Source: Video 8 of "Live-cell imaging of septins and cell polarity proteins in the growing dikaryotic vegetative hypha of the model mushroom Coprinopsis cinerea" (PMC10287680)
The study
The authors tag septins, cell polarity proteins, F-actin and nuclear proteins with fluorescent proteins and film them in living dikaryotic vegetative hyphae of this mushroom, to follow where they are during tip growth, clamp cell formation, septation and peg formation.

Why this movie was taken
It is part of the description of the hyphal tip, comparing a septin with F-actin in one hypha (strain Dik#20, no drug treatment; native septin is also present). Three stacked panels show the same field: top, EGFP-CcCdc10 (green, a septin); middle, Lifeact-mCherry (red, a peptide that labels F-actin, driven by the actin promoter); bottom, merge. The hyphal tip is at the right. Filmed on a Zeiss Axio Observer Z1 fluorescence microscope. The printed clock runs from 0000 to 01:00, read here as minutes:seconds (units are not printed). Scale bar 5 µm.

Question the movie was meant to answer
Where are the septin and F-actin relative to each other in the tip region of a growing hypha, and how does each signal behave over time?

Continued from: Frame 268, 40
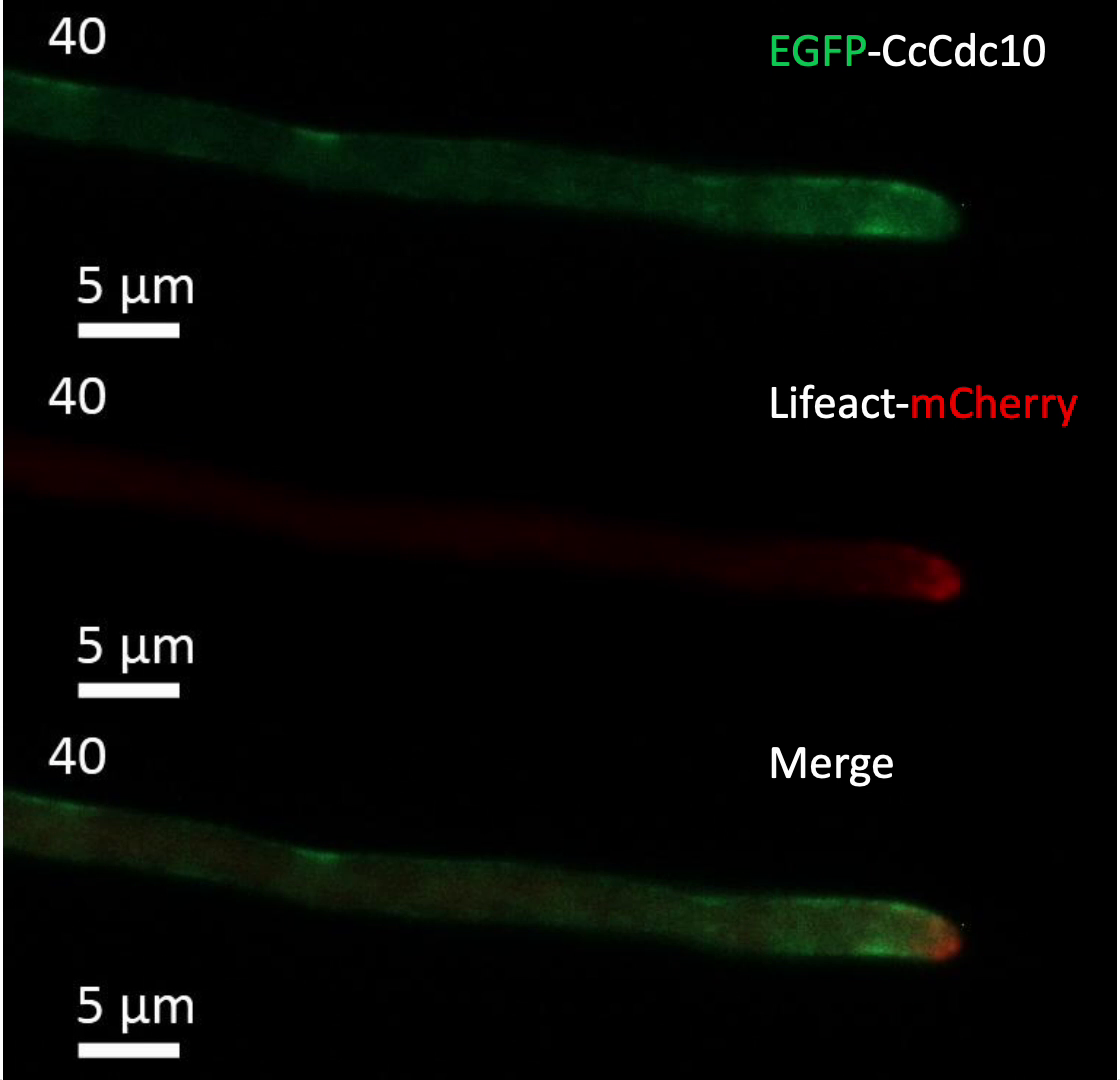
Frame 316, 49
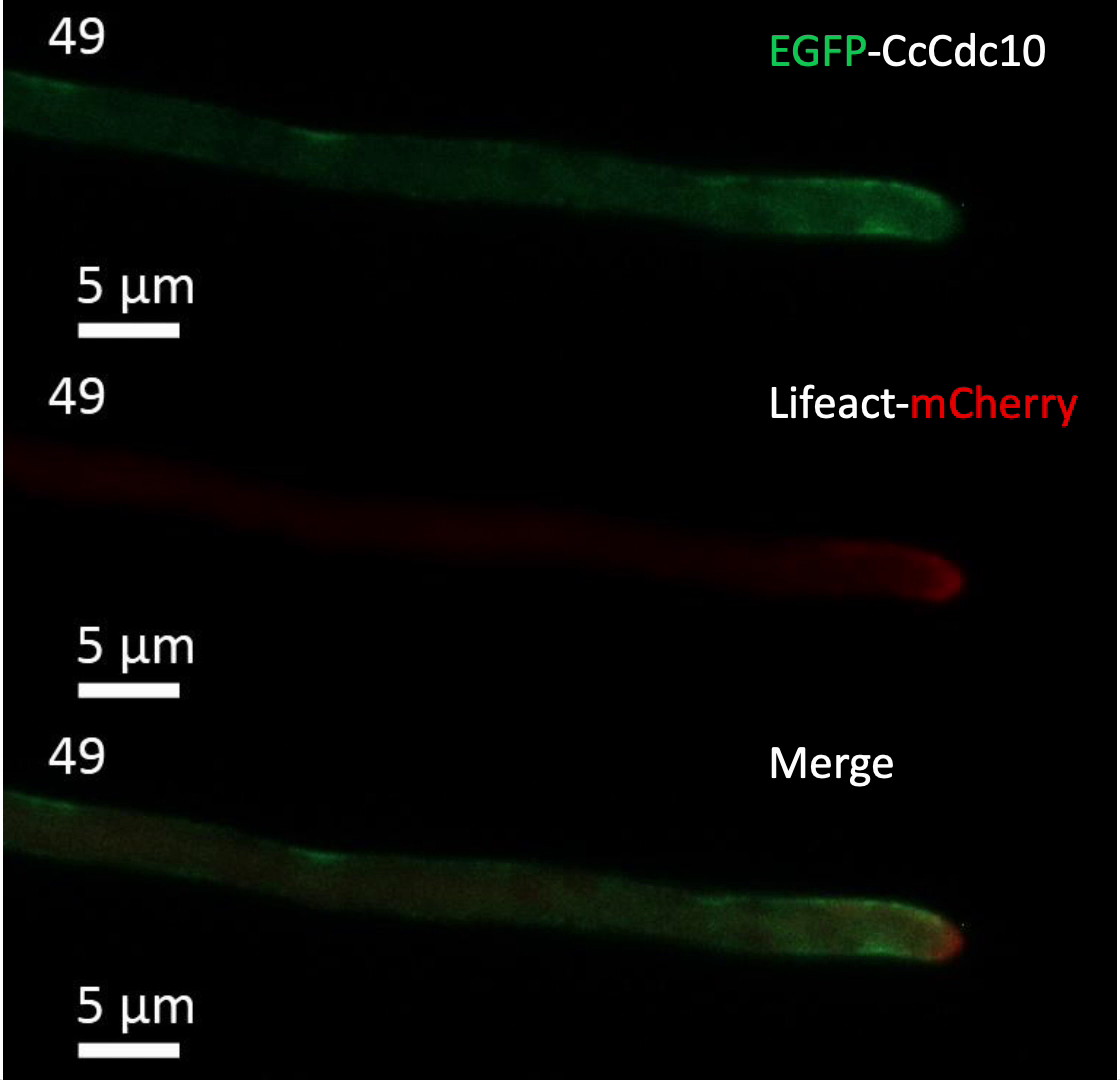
The hypha's apical F-actin spreads backward again, along the same shoulder as in the first spread (08), opposite the brightest septin patch. The Lifeact cap stays compact for the first few seconds, then a weaker signal extends along that shoulder to some 6 to 7 µm behind the apex, farther than before, leaving a thin, dimmer crescent at the tip. The wedge on the other flank fades further, so the favoured side has switched since 32, which fits filaments assembling and disassembling at shifting places around a stable polarity site. Shoulder signal rises by nearly half at its rear while the shaft keeps dimming, so bleaching cannot produce it, though a tilt or focus change could contribute.

EGFP-CcCdc10 stays on both flanks. The patch about 4 µm back keeps its place and breadth and dims together with the interior, so its fading is probably bleaching rather than disassembly, while the shoulder streaks on the opposite flank still stand out. Faint F-actin now runs alongside that shoulder septin, so the division is one of peak signals rather than strict exclusion. The apex gains about 0.13 µm more, half a micrometre in all, so slow growth continues through these rearrangements.

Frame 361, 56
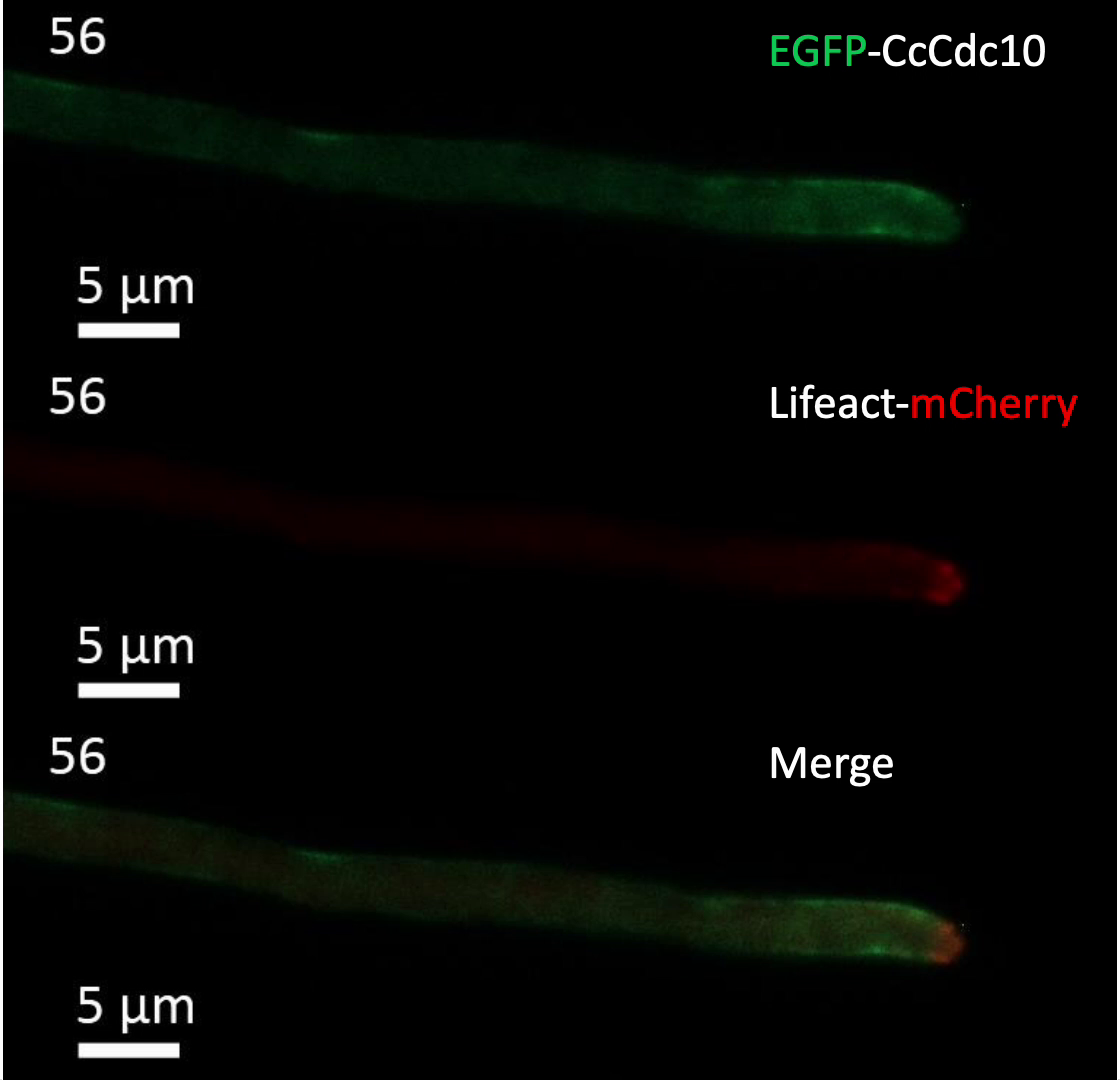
The hypha's apical F-actin contracts again into a compact cap, so the backward spread along the shoulder was another passing state. The shoulder Lifeact signal fades by about a quarter while the cap as a whole holds its level and its brightest spots gain, ending in roughly the last 2 µm of the dome as a few spots along its rim. The strongest of these now lie near 0.9 µm behind the edge instead of 0.5 µm. Bleaching would dim both regions, so it cannot explain the brighter spots, though refocusing could contribute. Filaments are probably lost along the shoulder and regrouped near the apex; the spots could be filament clusters or endocytic actin patches, which this resolution cannot separate. Repeated spreading and return suggest that something more stable than the filaments, perhaps a polarity complex, marks the apex.

EGFP-CcCdc10 keeps its sites on both flanks, but the patch about 4 µm back shrinks to a small spot and the far shaft streak dims, through partial disassembly, bleaching or defocus. On the opposite shoulder septin becomes more prominent as F-actin retreats from it; one coincidence cannot show a link. The apex gains a further 0.05 µm or so, keeping to its slow advance.

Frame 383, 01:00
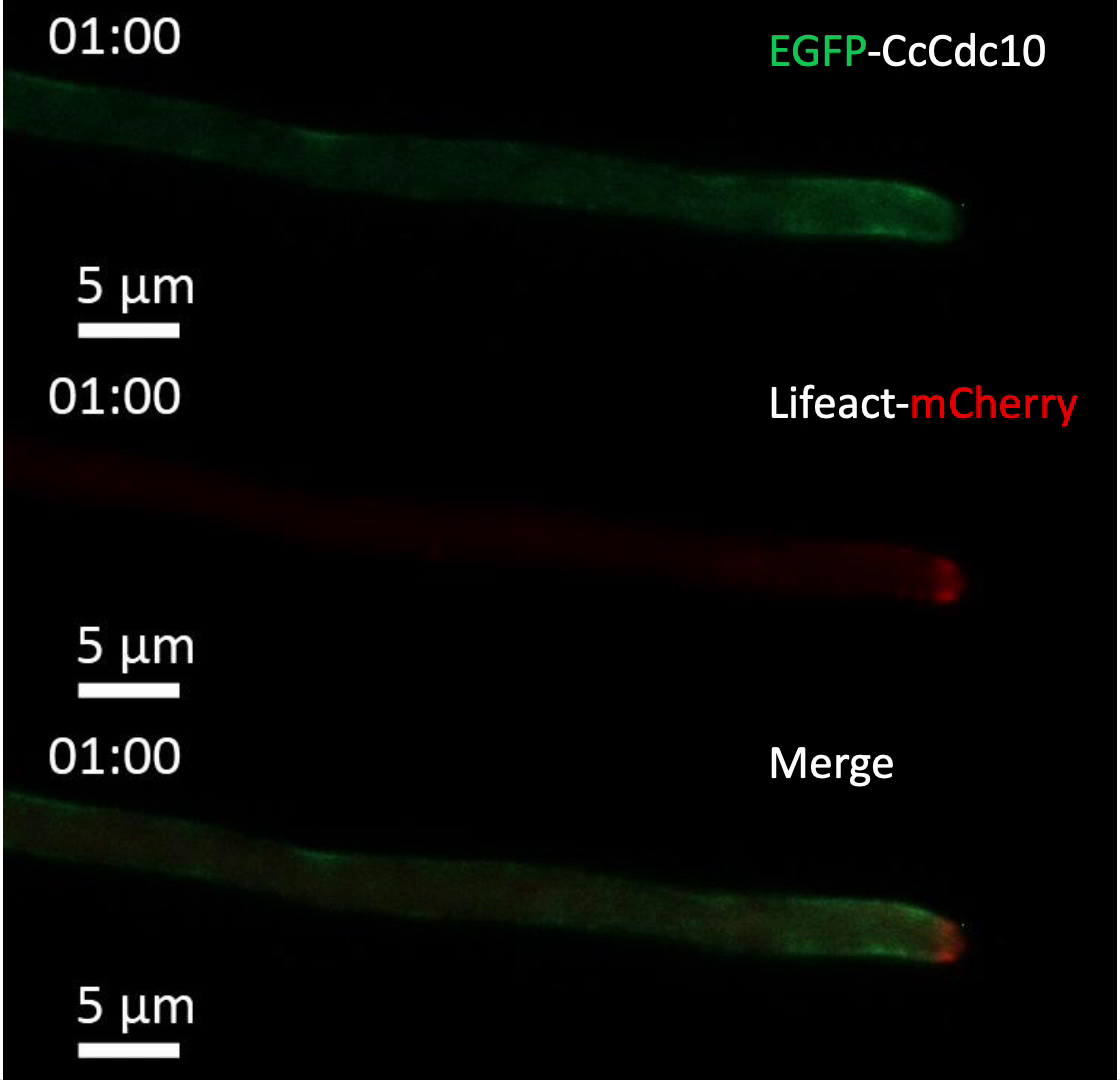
The hypha's apical F-actin holds its compact form, with no new backward spread. Lifeact stays in roughly the last 1.5 µm of the dome, and its brighter spots settle into a narrow band across the cap, strongest at the two edges, with the spot on the side of the septin patch brightening most and the extreme apex paler. Filaments are probably still exchanging within it; a band brightest at its edges could be an optical section through a ring of actin patches, but this is a guess.

EGFP-CcCdc10 still lines both flanks and is weak at the extreme apex. The small spot about 4 µm back softens into a fainter flank signal, while the far shaft streak persists, so its earlier dimming was not loss of the site. The brighter diffuse zone still falls off in two steps, near 9 and near 13 µm back, at the same places along the hypha.

The apex does not measurably advance in these four seconds, in which its mean rate would give only about 0.05 µm. Over the minute it gained about 0.6 µm while the shaft streaks stayed put, so the hypha is growing slowly. Septin kept its main flank sites while F-actin repeatedly remodelled at the apex: adjoining domains with different dynamics. Their positions alone cannot show whether septin confines the actin.

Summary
The leading hyphal cell grows slowly while keeping two adjoining cortical zones. F-actin occupies the apical dome, where fungi usually deliver vesicles, and septin lines the flanks, probably as membrane-bound filaments above a diffuse pool. Lifeact begins as a compact cap (0000), spreads back along one shoulder (08), and contracts by 24. It leans toward the other flank (32), evens out mainly as that wedge fades (40), extends again along the first shoulder (49), and returns to a compact cap of a few spots (56 to 01:00). The cap dims by about the same fraction as the shaft over the minute, so its overall fading is probably bleaching, but uniform bleaching cannot explain the changes of shape; filaments are probably turning over around a stable polarity site. EGFP-CcCdc10 keeps its main sites throughout, although individual streaks soften and dim, and the septin on one shoulder becomes relatively brighter from 40 onward.

The apex advances about 0.6 µm in the minute, in both channels, while the septin streaks in the shaft stay put. Stage drift is therefore unlikely, and the hypha grows at roughly 0.7 µm per minute. The advance is unclear until about 16 and evident from about 32 to 40.

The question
The movie answers this partly. The positions are clear: peak F-actin fills the last 1.5 to 3 µm of the dome, while cortical septin lies mainly behind it and is weak at the extreme apex (0000, 01:00). The zones meet at the shoulder, and weak F-actin can run beside septin (32, 49), so this is not strict exclusion. The weak apex may not be general: in the study's Movie 2, another strain with the same tagged septin shows bright signal right at the tip. The dynamics are clear in outline: F-actin reshapes within seconds while septin keeps its main sites (0000, 08, 32, 49, 01:00). Septin exchange rates are not answered, because bleaching and focus affect both signals. F-actin rates may be underestimated, since abundant Lifeact slowed actin cables in Aspergillus (PMC4860496). One hypha growing slowly for one minute cannot show how the pattern changes with faster growth, or whether septin confines actin.

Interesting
First, a septin streak persists about 31 µm behind the apex, at a slight bend. Septins elsewhere are recruited to micrometre-scale membrane curvature (PMC6299245), so the bend could retain it. Its persistence is clear, but the cause is a guess. Bending hyphae in microchannels and measuring septin recruitment would test it.

Second, the actin cap changes flanks (08, 32, then 49), and the apex ends slightly displaced toward the flank favoured at 32. Wandering actin might steer growth, though in Candida the position of the apical vesicle body does not reliably predict direction (PMC4371639). I am fairly confident of the switch, but weakly of any link to steering. Longer, volumetric imaging of a Cdc42 reporter, Lifeact and tip direction would test whether the asymmetry precedes turns.

Third, shoulder septin 2 to 3.5 µm behind the apex holds its brightness from 32 to 40 and outlasts older streaks farther back, while the diffuse signal fades. Septin may be recruited behind the dome as the tip moves on, or that edge may have come into focus. Photoactivated septin followed during faster growth would separate these.

Fourth, diffuse septin falls off in two fixed steps, near 9 and near 13 µm back, and the front outshines the shaft by 1.6-fold at the start and about twofold later. This could be a subapical septin pool, exclusion by vacuoles or nuclei farther back, or focus. The gradient is clear, its cause uncertain. Free fluorescent protein and a vacuole dye would separate these, and photobleaching recovery would compare septin exchange along the cell.

